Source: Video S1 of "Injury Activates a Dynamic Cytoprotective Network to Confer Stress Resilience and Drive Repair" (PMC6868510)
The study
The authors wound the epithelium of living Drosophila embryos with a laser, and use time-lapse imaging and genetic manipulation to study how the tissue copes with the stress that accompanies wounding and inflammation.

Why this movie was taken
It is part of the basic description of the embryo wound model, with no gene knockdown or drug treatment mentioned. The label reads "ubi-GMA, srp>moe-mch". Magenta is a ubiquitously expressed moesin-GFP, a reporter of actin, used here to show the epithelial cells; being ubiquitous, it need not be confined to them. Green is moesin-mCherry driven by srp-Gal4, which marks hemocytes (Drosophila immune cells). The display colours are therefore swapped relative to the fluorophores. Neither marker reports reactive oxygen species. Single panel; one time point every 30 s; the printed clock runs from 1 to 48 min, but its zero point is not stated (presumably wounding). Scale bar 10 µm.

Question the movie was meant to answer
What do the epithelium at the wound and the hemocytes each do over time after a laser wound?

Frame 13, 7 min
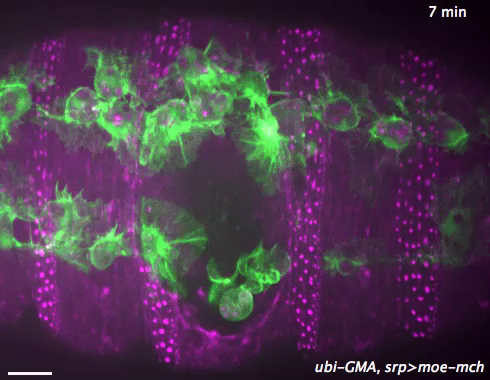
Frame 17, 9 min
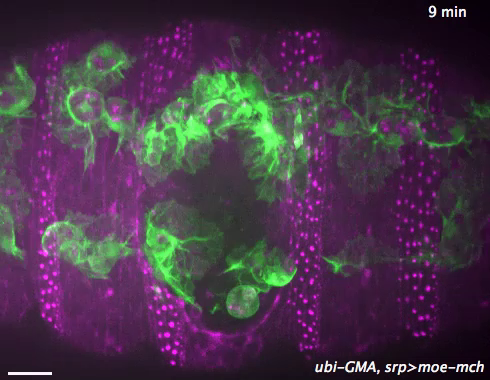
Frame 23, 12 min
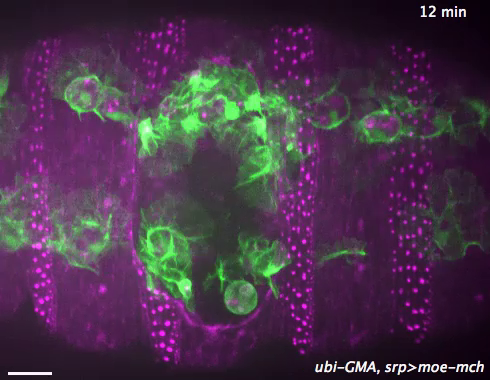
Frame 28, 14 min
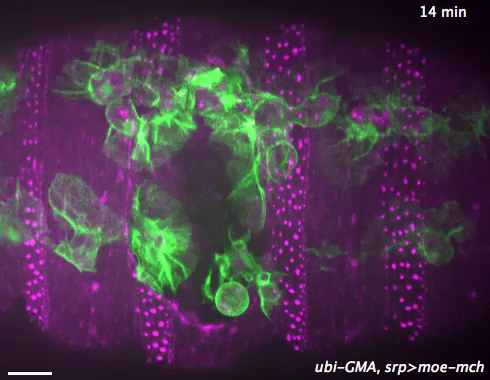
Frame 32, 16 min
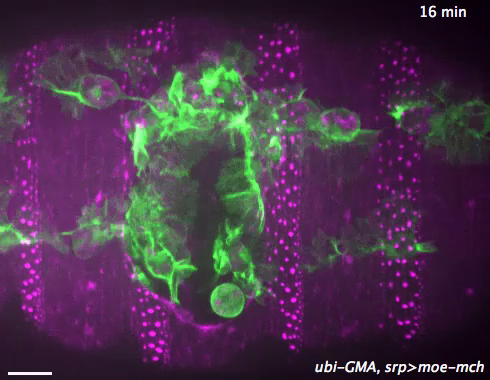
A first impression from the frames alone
The two wound hemocyte groups line up with two pre-existing longitudinal hemocyte rows. Seen: once the early network retracts, outside hemocytes lie mostly in two rows along the head-tail axis, on both sides of the wound. The packed front sits in line with one row and the fan-shaped group with the other, and coverage stays weakest between them. From about 37 min single cells appear between the rows. Established: embryonic hemocytes travel and line up along longitudinal routes before they disperse. Inference: the uneven coverage of the wound may reflect where the supply routes meet it as much as the local strength of the attractant.

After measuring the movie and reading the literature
Wound immune cells sit roughly on two tracks
In one wounded fly embryo, immune cells gather in two groups roughly level with the two head-to-tail rows they occupy nearby, a normal layout already described for unwounded embryos; whether the rows supply the wound remains untested.

What could not be shown comes first. The idea that two supply routes cause the uneven coverage needs wounds placed off the rows, dispersed-hemocyte controls and nuclear tracks. None is available. An automatic test of where wound cells came from failed its positive control, missing 20 of the 24 pixels that a visible cell moved, so its results and my earlier flow rates are withdrawn.

What is seen, in one movie: hemocytes outside the wound form two head-to-tail rows 25-33 um apart, in 10 of 10 time windows on the left and 7 of 10 on the right. Inside the wound are two concentrations, present from the first frames, with weaker coverage between them. They lie within 4.5 um of a row in 26 of 38 comparisons; the lower group is displaced from the left row in all ten windows, and the largest offset is 10 um. The left profile fits better after a shift of 20-35 pixels. So 'roughly level' is fair, 'aligned' is too strong.

Other details change too. Early groups lie inside the wound tips, not at them. The left rows emerge during the movie as the midline network clears, so they are only partly pre-existing. Single cells between rows appear before 37 min.

I followed seven row cells by eye. Four reached the wound or its margin, each joining its own row's group; two did not, including a lower right cell that left its row for the midline zone; one was unresolved. Against row supply, the lower group grew markedly while the row cells beside it stayed outside. Cells already in the wound, deeper cells or spreading could account for that growth. The wound centre also nearly coincides with the midline between rows, so simple filling from the margins would look similar.

The rows themselves are ordinary. A published protocol describes hemocytes leaving the ventral midline for the edges of the nerve cord. That these rows are those edges is inference, because the nerve cord is not labelled.

The source paper reports rapid recruitment and high numbers only. Fig. 1 and Fig. S1 were viewed; a control series in S1W shows two groups at two of three time points, without comment. Five other movies had no usable hemocyte marker. Earlier wound work already allows for starting cell number. What remains is a rough one-embryo correspondence with known anatomy, and a caution against reading attractant strength directly from hemocyte position.

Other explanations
1. Geometry: cells enter from all margins and the deep centre fills last. For: cells line both sides at mid-level by frames 30-45; wound centre and row midline nearly coincide. Cannot be separated from the row account. About 35% as main cause.
2. Stronger attraction at the ends of the oval. For: groups lie at the tips late; lower group grows without visible row entry. Against: early groups sit inside the tips and the upper tip to lower tip pattern is present in frames 1-4. About 20%.
3. Deep supply, spreading or cell contacts enlarge each group locally. For: lower-group growth described above. About 15%.
4. Imaging artefact making the rows. Against: present before and after the display step, and individual cells are visible in them. Below 3%.

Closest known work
Nearest: PMC2830251 (opened): by the end of stage 13 hemocytes form a single ventral midline line, then move laterally to the edges of the ventral nerve cord. Same: two rows, midline population lost. Left as new: only that wound groups in one embryo lie roughly level with those rows.
PMC4398973 (opened): hemocytes migrate within defined ventral domains; contact repulsion. No wound pattern in passages read.
PMC7428013 (opened): macrophages along both sides and midline of the nerve cord; pre-wound numbers and wound responses scored. No pattern within the wound in passages read.
PMC8060507 (opened): wound responses normalised to pre-wound cell numbers; distance of non-responders measured. Starting supply already considered; row position not.
PMC4985561 (opened): attractant inferred from pupal tracks. PMC5300050 (opened): reviews the nerve cord route. PMC6432709 and PMC3744071 (opened): nothing relevant in passages read.

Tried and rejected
Optical-flow velocities and advected origins: a one-step synthetic shift was recovered, but the real moving cell was missed by 20 of 24 px, so both are discarded. Gap follows rows or wound centre: wound centre moves y about 205 to 170, gap 190 to 170, not decisive. Straight lower edge near y=262 as a projection seam: position differs left and right and wound cells cross it. Denticle-belt coordinates: epidermis slides relative to the lower row, so unsuitable. Other movies as controls: none usable.

